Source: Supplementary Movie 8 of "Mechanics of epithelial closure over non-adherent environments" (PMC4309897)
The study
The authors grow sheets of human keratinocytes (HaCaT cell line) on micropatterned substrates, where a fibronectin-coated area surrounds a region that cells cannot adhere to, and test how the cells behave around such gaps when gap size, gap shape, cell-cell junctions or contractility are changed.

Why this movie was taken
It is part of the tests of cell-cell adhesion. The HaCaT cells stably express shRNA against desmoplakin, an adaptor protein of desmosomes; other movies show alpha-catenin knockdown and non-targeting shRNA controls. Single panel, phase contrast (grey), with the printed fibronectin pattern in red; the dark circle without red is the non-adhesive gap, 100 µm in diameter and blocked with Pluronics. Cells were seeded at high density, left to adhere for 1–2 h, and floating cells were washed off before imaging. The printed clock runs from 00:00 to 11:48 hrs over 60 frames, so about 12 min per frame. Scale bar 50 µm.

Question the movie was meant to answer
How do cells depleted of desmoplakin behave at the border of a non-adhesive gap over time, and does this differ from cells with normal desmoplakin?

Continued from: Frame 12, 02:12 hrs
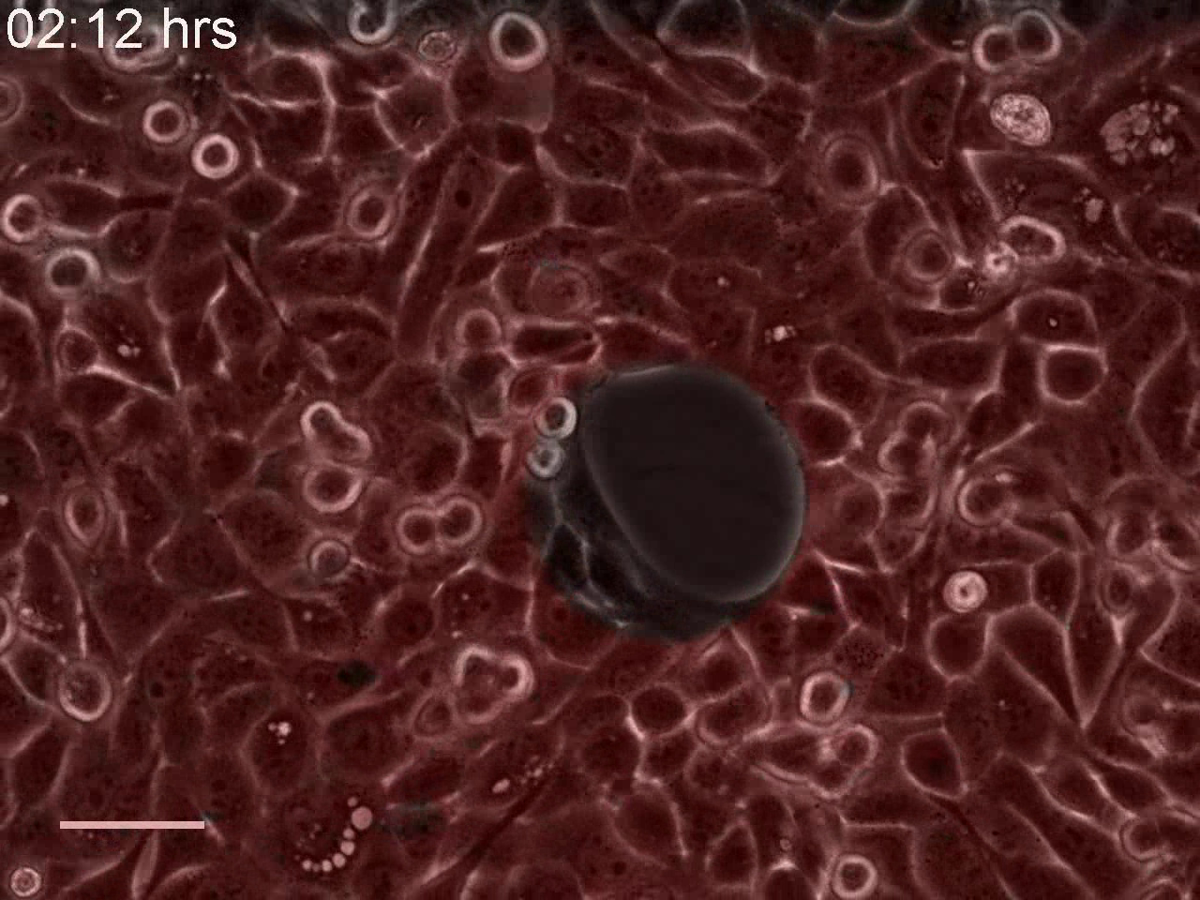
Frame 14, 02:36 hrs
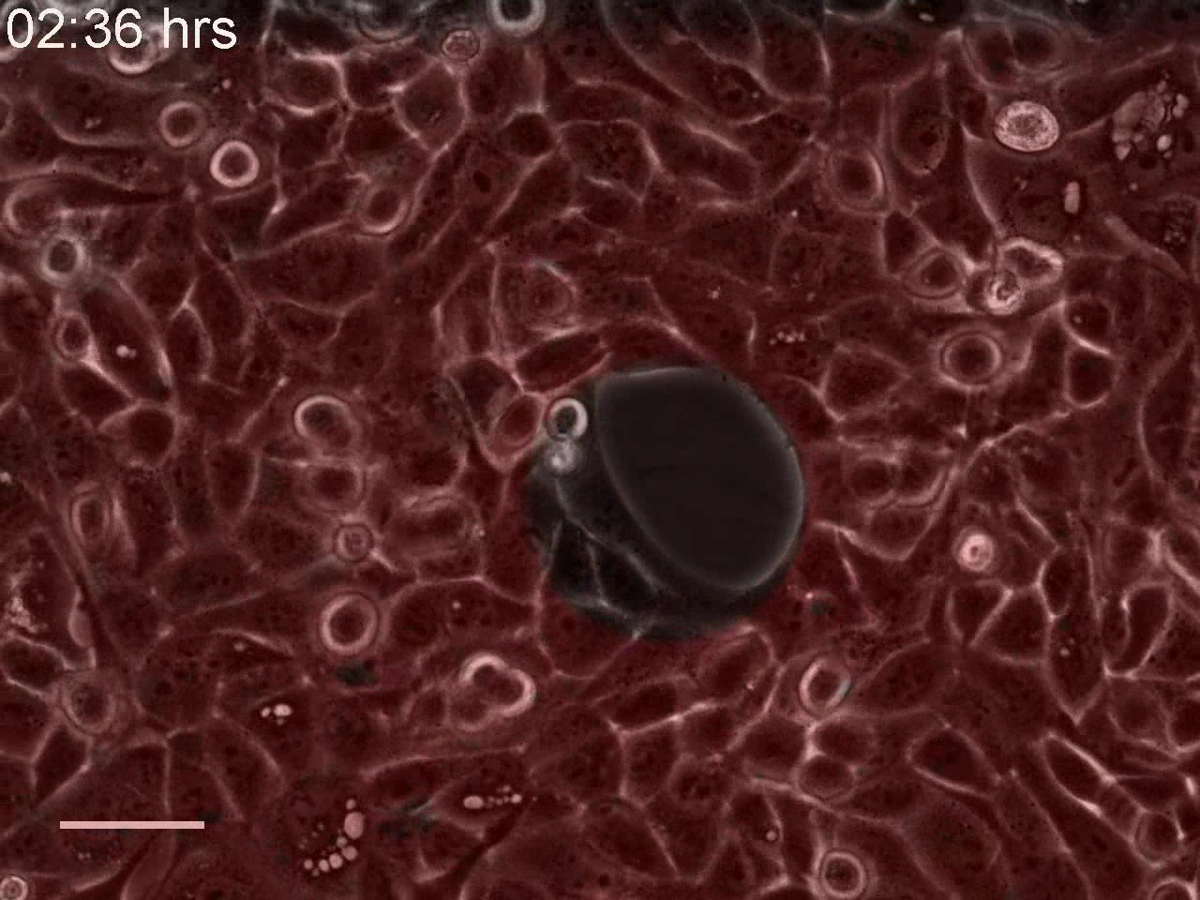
The desmoplakin-depleted sheet is still extending its suspended part from one side, so the remaining junctions are holding under a growing span. The lower-left margin has advanced about 5–8 µm over both intervals, taking the overhang to roughly 35 µm, while the right margin stays on the fibronectin edge. The leading edge remains smooth and unbroken. Behind it, thin cell borders have lengthened, some running nearly parallel to the margin, which suggests the bridging cells are being stretched. That fits tension along the rim, probably from actomyosin, with the load perhaps passing through adherens junctions; crowding pressure remains possible. The two round cells on the upper overhang moved inward by a few micrometres, probably carried by the sheet beneath, and the lower one became less distinctly round.

Behind the border, the paired spheres left of the gap flattened into the sheet in the last 12 min, consistent with daughters respreading after division. Two more flat cells, lower left and upper right of the gap, rounded up, probably entering mitosis.

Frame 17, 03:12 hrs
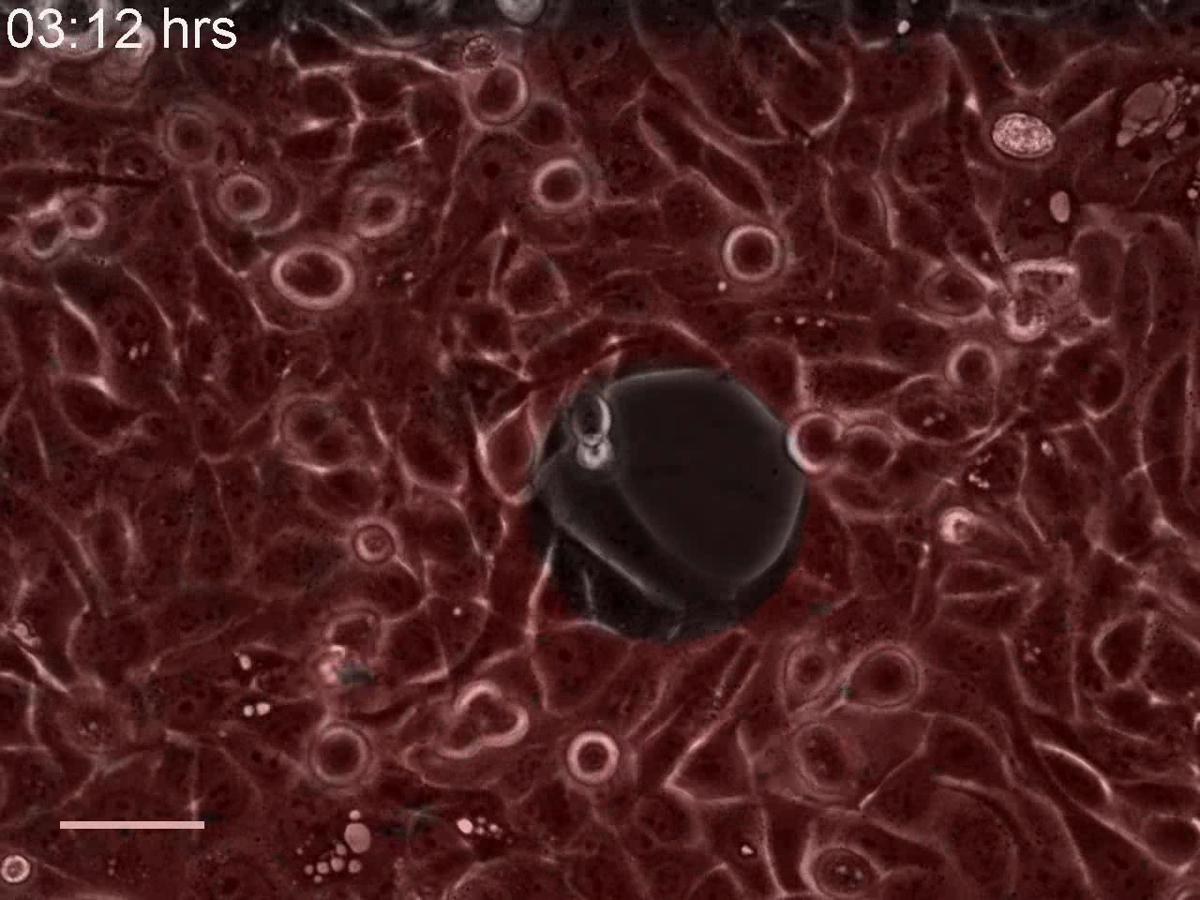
The desmoplakin-depleted sheet is reaching its limit at the lower left, although its remaining junctions still hold. That margin has moved only about 3 µm over these 36 min; the overhang peaked near 40 µm at 03:00 and gained nothing more by 03:12. The suspended crescent is also slightly wider around the bottom and lower right, while the upper right rim stays close to fibronectin. The free edge remains unbroken, and a cell border behind it has become longer and almost straight, nearly parallel to it. This supports stretching of the bridging cells along the margin, probably by actomyosin load shared through adherens junctions. Inward pull may now be nearly balanced by the stretched cells behind. The two round cells on top moved inward about 9 µm, more than the margin beneath them, so they now sit close to the free edge; the sheet under them may be stretching, or they may be crawling.

At the right rim, a flat cell rounded into a refractile sphere within 12 min and now slightly overhangs the gap, probably entering mitosis; this is not bridging. More flat cells have rounded above and below the gap. Far to the left, one sphere became two smaller ones, consistent with division.

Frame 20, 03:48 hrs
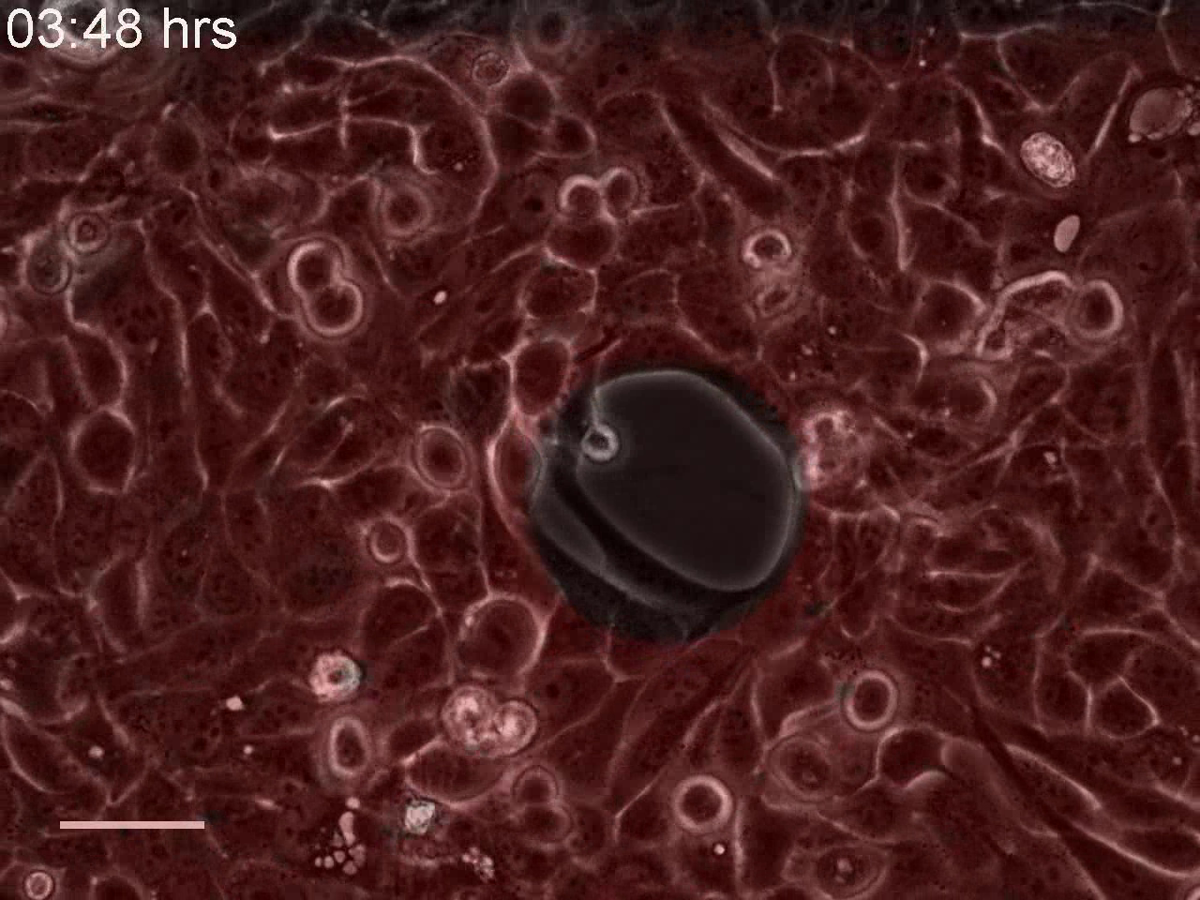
The desmoplakin-depleted bridge is slipping back on its original side while a new part of the rim begins to lift off. The lower-left and bottom margins have each retreated about 6–7 µm since 03:12, yet an overhang of nearly 10 µm now follows the upper right. The suspended cells are therefore redistributing, perhaps because tension is equalising around the rim, and the opening has not shrunk.

Within the lower-left overhang, a lens-shaped area about 10 µm wide opened at 03:24–03:36 between the band of cells along the free edge and the cells behind. It is smooth, free of granules and brighter than the main opening, so it is probably a small second hole, with the halos of its close margins filling it; an extremely thinned cell is less likely. Contact between suspended cells may thus have given way locally under load, while the band itself stayed continuous. Just behind, a cell is rounding, but after the retreat began.

Of the two passengers, only one remains distinctly round. The right-rim sphere has turned uneven and blebbed, leaving mitotic exit or death open. Four rounded cells farther out have become pairs, one already flattening within about 24 min, so division continues to add cells, and possibly crowding. A granular, blebbing cell at the lower left suggests death.

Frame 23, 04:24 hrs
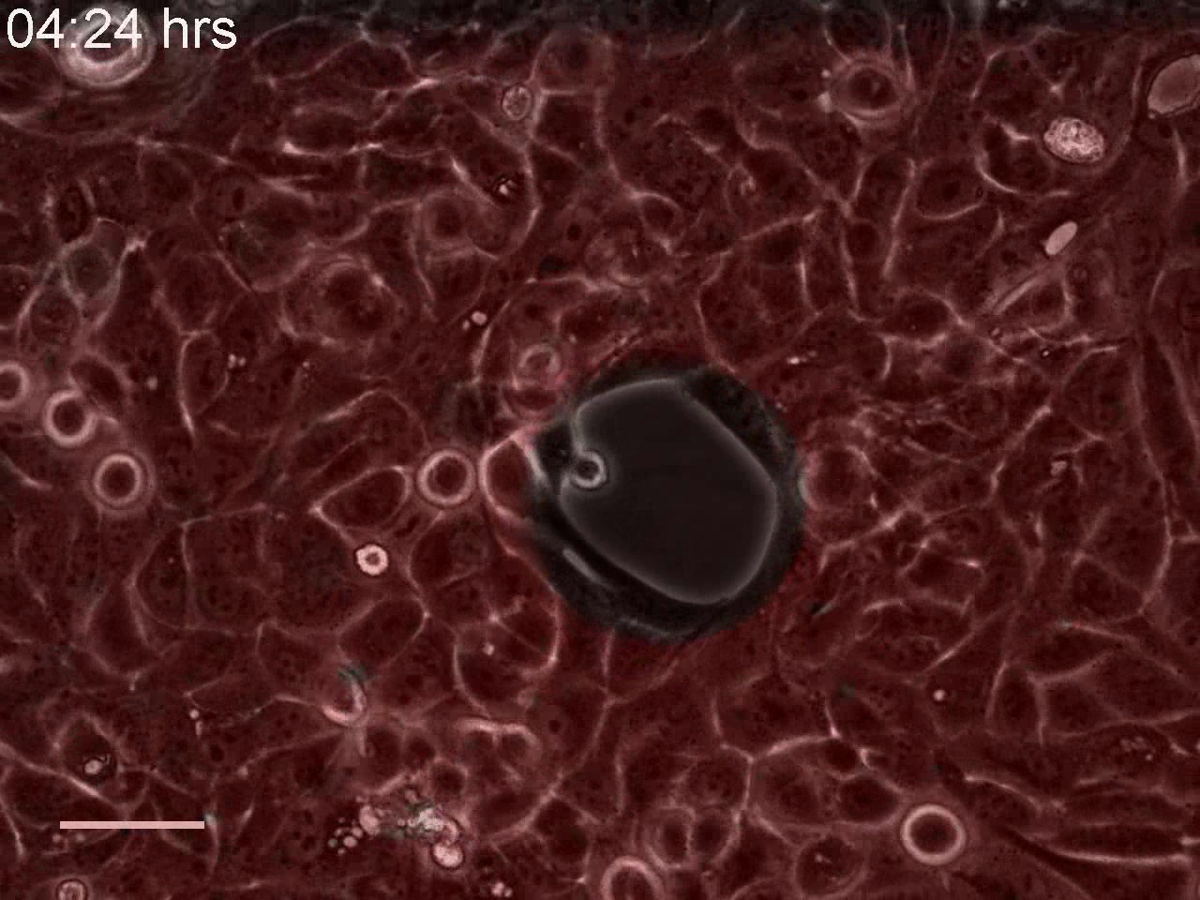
The desmoplakin-depleted bridge is now being built from the opposite side. The upper-right and right overhang has grown to roughly 11–17 µm, with granular cytoplasm showing that spread cells fill it. Meanwhile the lower-left margin has slipped back about 10 µm. The free edge stays continuous, so this looks like redistribution within a linked ring rather than rupture of the rim. The pale lens in the lower-left overhang has narrowed to a thin, bright sliver, so if it was a hole, the cells on either side are drawing it shut again, helped perhaps by the strain easing as this side retreats. Probably the newly suspended side pulls on the older one through the shared rim; a division just behind the lower left may also have loosened its anchorage, although the retreat began earlier. The opening has changed shape but not area, and the passenger cell moves with the retreating edge.

The blebbed right-rim cell rounded briefly, then flattened into the sheet, favouring mitotic exit over death. Below the gap, a sphere elongated, split and began flattening within 36 min, a clear division; other spheres left of the gap are newly rounded.

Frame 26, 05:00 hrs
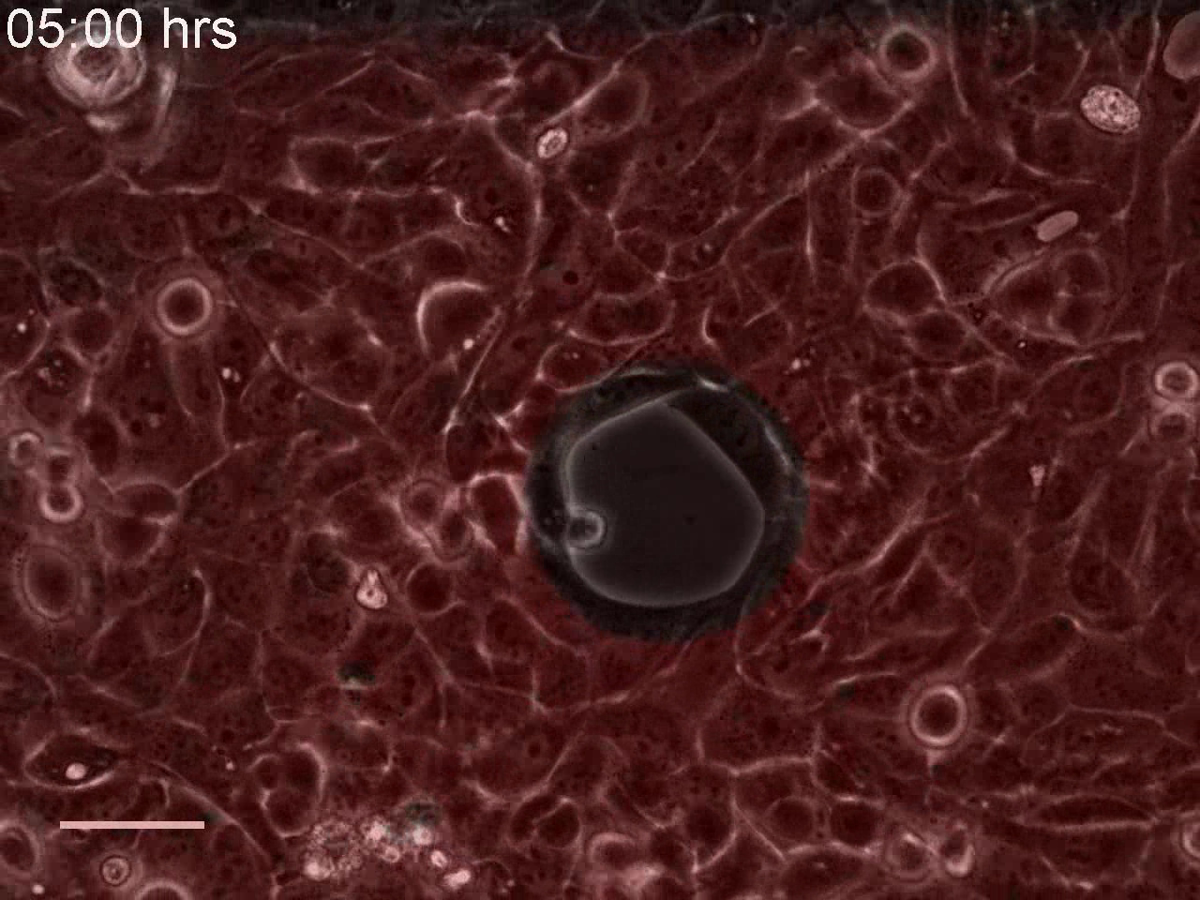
The desmoplakin-depleted cells have shifted most of the bridging to the top of the gap, with only modest net closure. The upper margin has advanced roughly 8 µm since 04:24, taking the upper-right overhang past 20 µm, while the lower-left overhang has slipped back about 10 µm. The sliver that remained of the pale lens there shrank to a speck by 04:36 and was gone by 04:48, so the probable hole resealed about 80 min after it appeared. The free edge is still unbroken, supporting redistribution over loss of the rim. Two nearly straight margins now meet at a corner at the top, as expected if tensed rim segments pull against a shared anchor, probably a cell-cell contact.

The passenger slid about 20 µm down the left margin at a steady pace, so it no longer simply follows inward or outward edge motion; the suspended cells may be shearing along the rim, or it may be crawling.

Just left of the gap, a sphere elongated and split, and farther left another divided and flattened within 36 min. Local rounding during division could loosen anchorage, but the lower-left retreat began before this nearest split.

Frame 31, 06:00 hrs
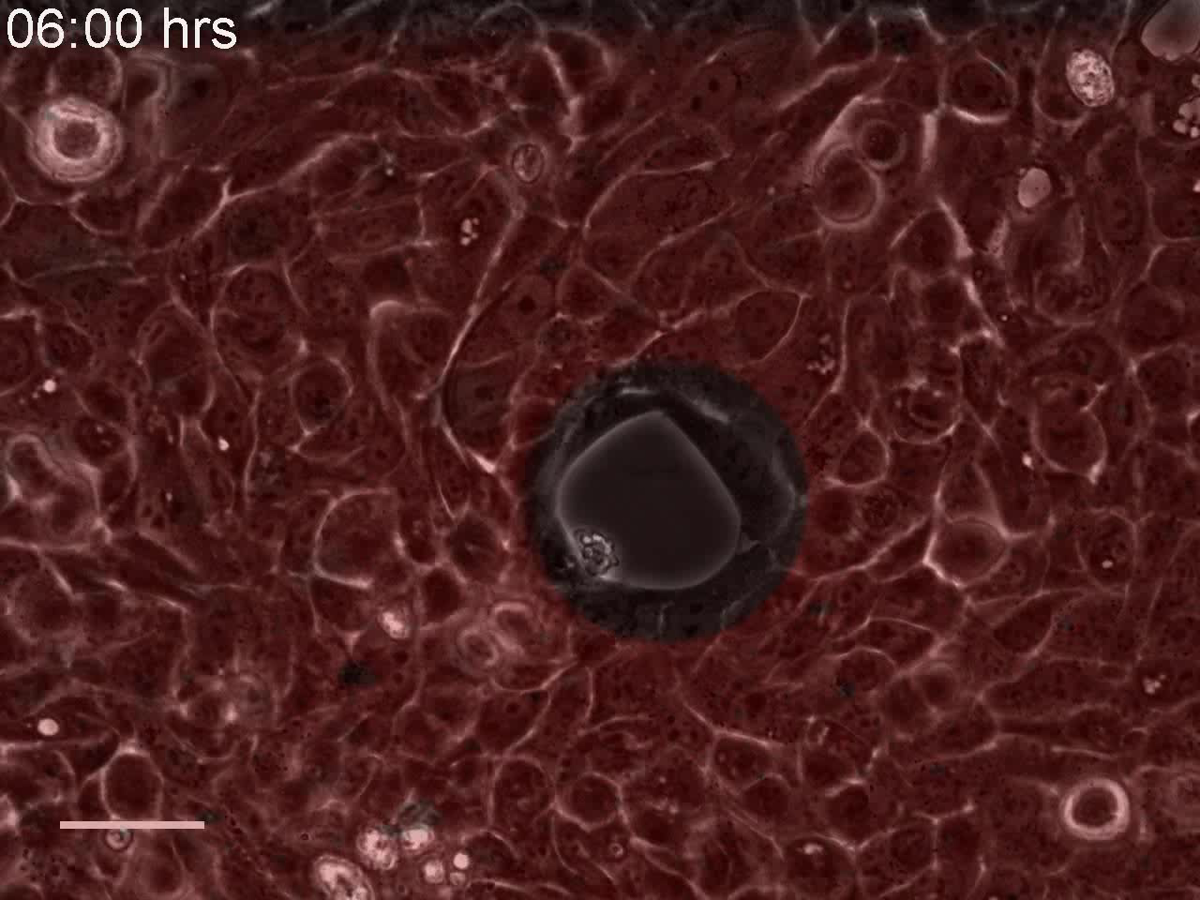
The desmoplakin-depleted bridge is closing again, slowly and mainly from the right. That margin advanced about 9 µm over the hour and the top and bottom about 5 µm each, while the left slipped back a few micrometres. The opening is now roughly 60 µm across, about a quarter smaller in area, with a continuous edge. Pulling spread unevenly around a linked rim still fits, and the remaining junctions are bearing it. The corner at the top persists as a likely anchor between tensed margins.

The passenger slid about 8 µm further, stopped, then turned granular and blebbed within the last 12 min, probably dying; its death leaves the edge intact.

Just behind the lower-left border, a cell rounded up and now appears as two bodies about 36 min later, yet the nearby overhang did not retreat clearly. This weakens my suggestion that division loosens anchorage there. Farther left, a sphere divided and its daughters flattened within 24 min, so the sheet keeps gaining cells.

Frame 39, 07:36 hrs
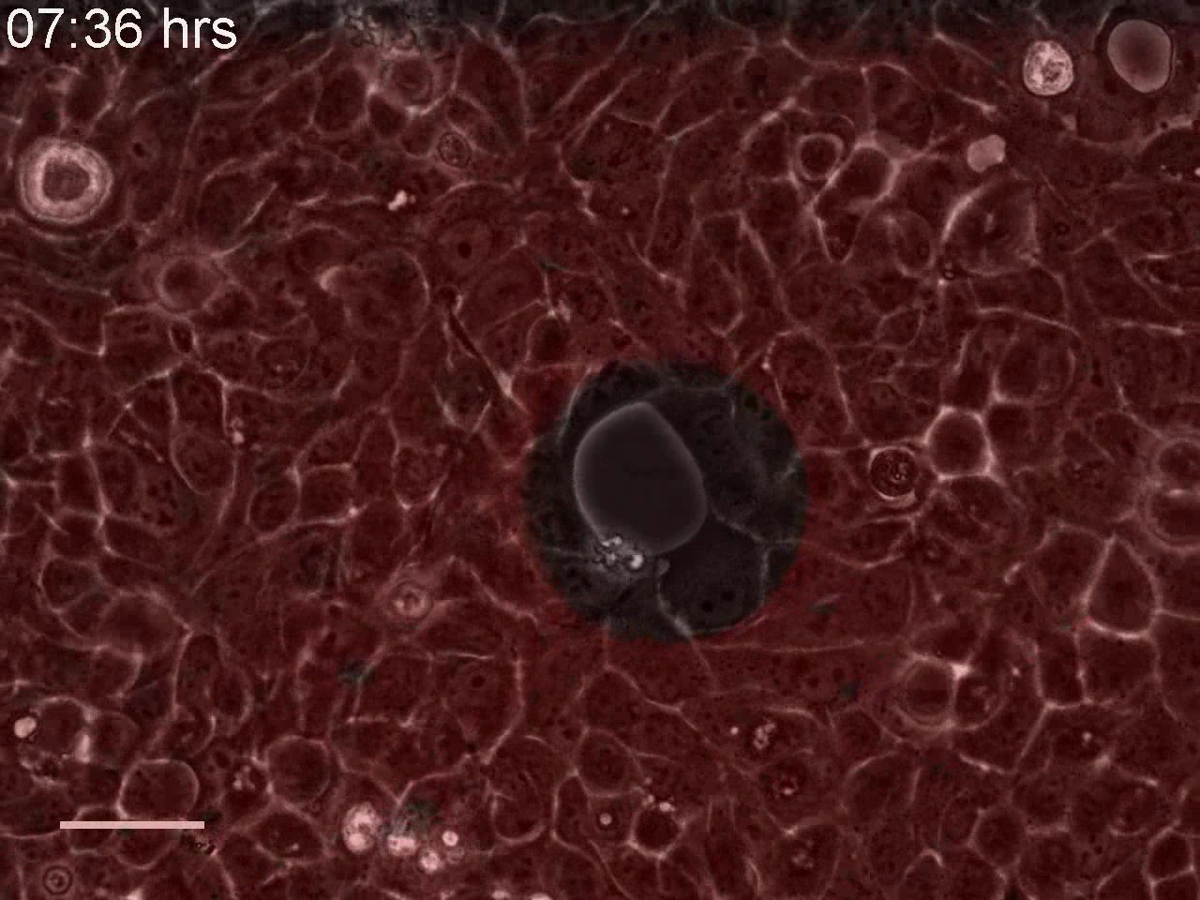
The desmoplakin-depleted bridge has changed from shuffling suspended cells around the rim to net closure, with most of the advance after about 07:00. The right and lower-right margins each moved in about 12 µm and the left regained about 6 µm, while the top slipped back before recovering. The opening is now roughly 42 by 52 µm, about a third smaller in area. Its straight sides have mostly rounded into an oval, keeping only a blunt corner at the top, as expected if rim tension is becoming more even. Broad cells with clear borders now span the lower-right overhang, some borders running outward from the free edge. These unbroken contacts show that the remaining junctions bear the wider sheet, probably through adherens junctions.

The dying passenger has broken into refractile fragments that ride on the edge without stopping it. To the right of the gap and below it, rounded cells blebbed and resolved into flattening daughters, consistent with divisions. The divisions shortly preceded the faster advance, so crowding may have helped, although rim contraction could explain it alone.

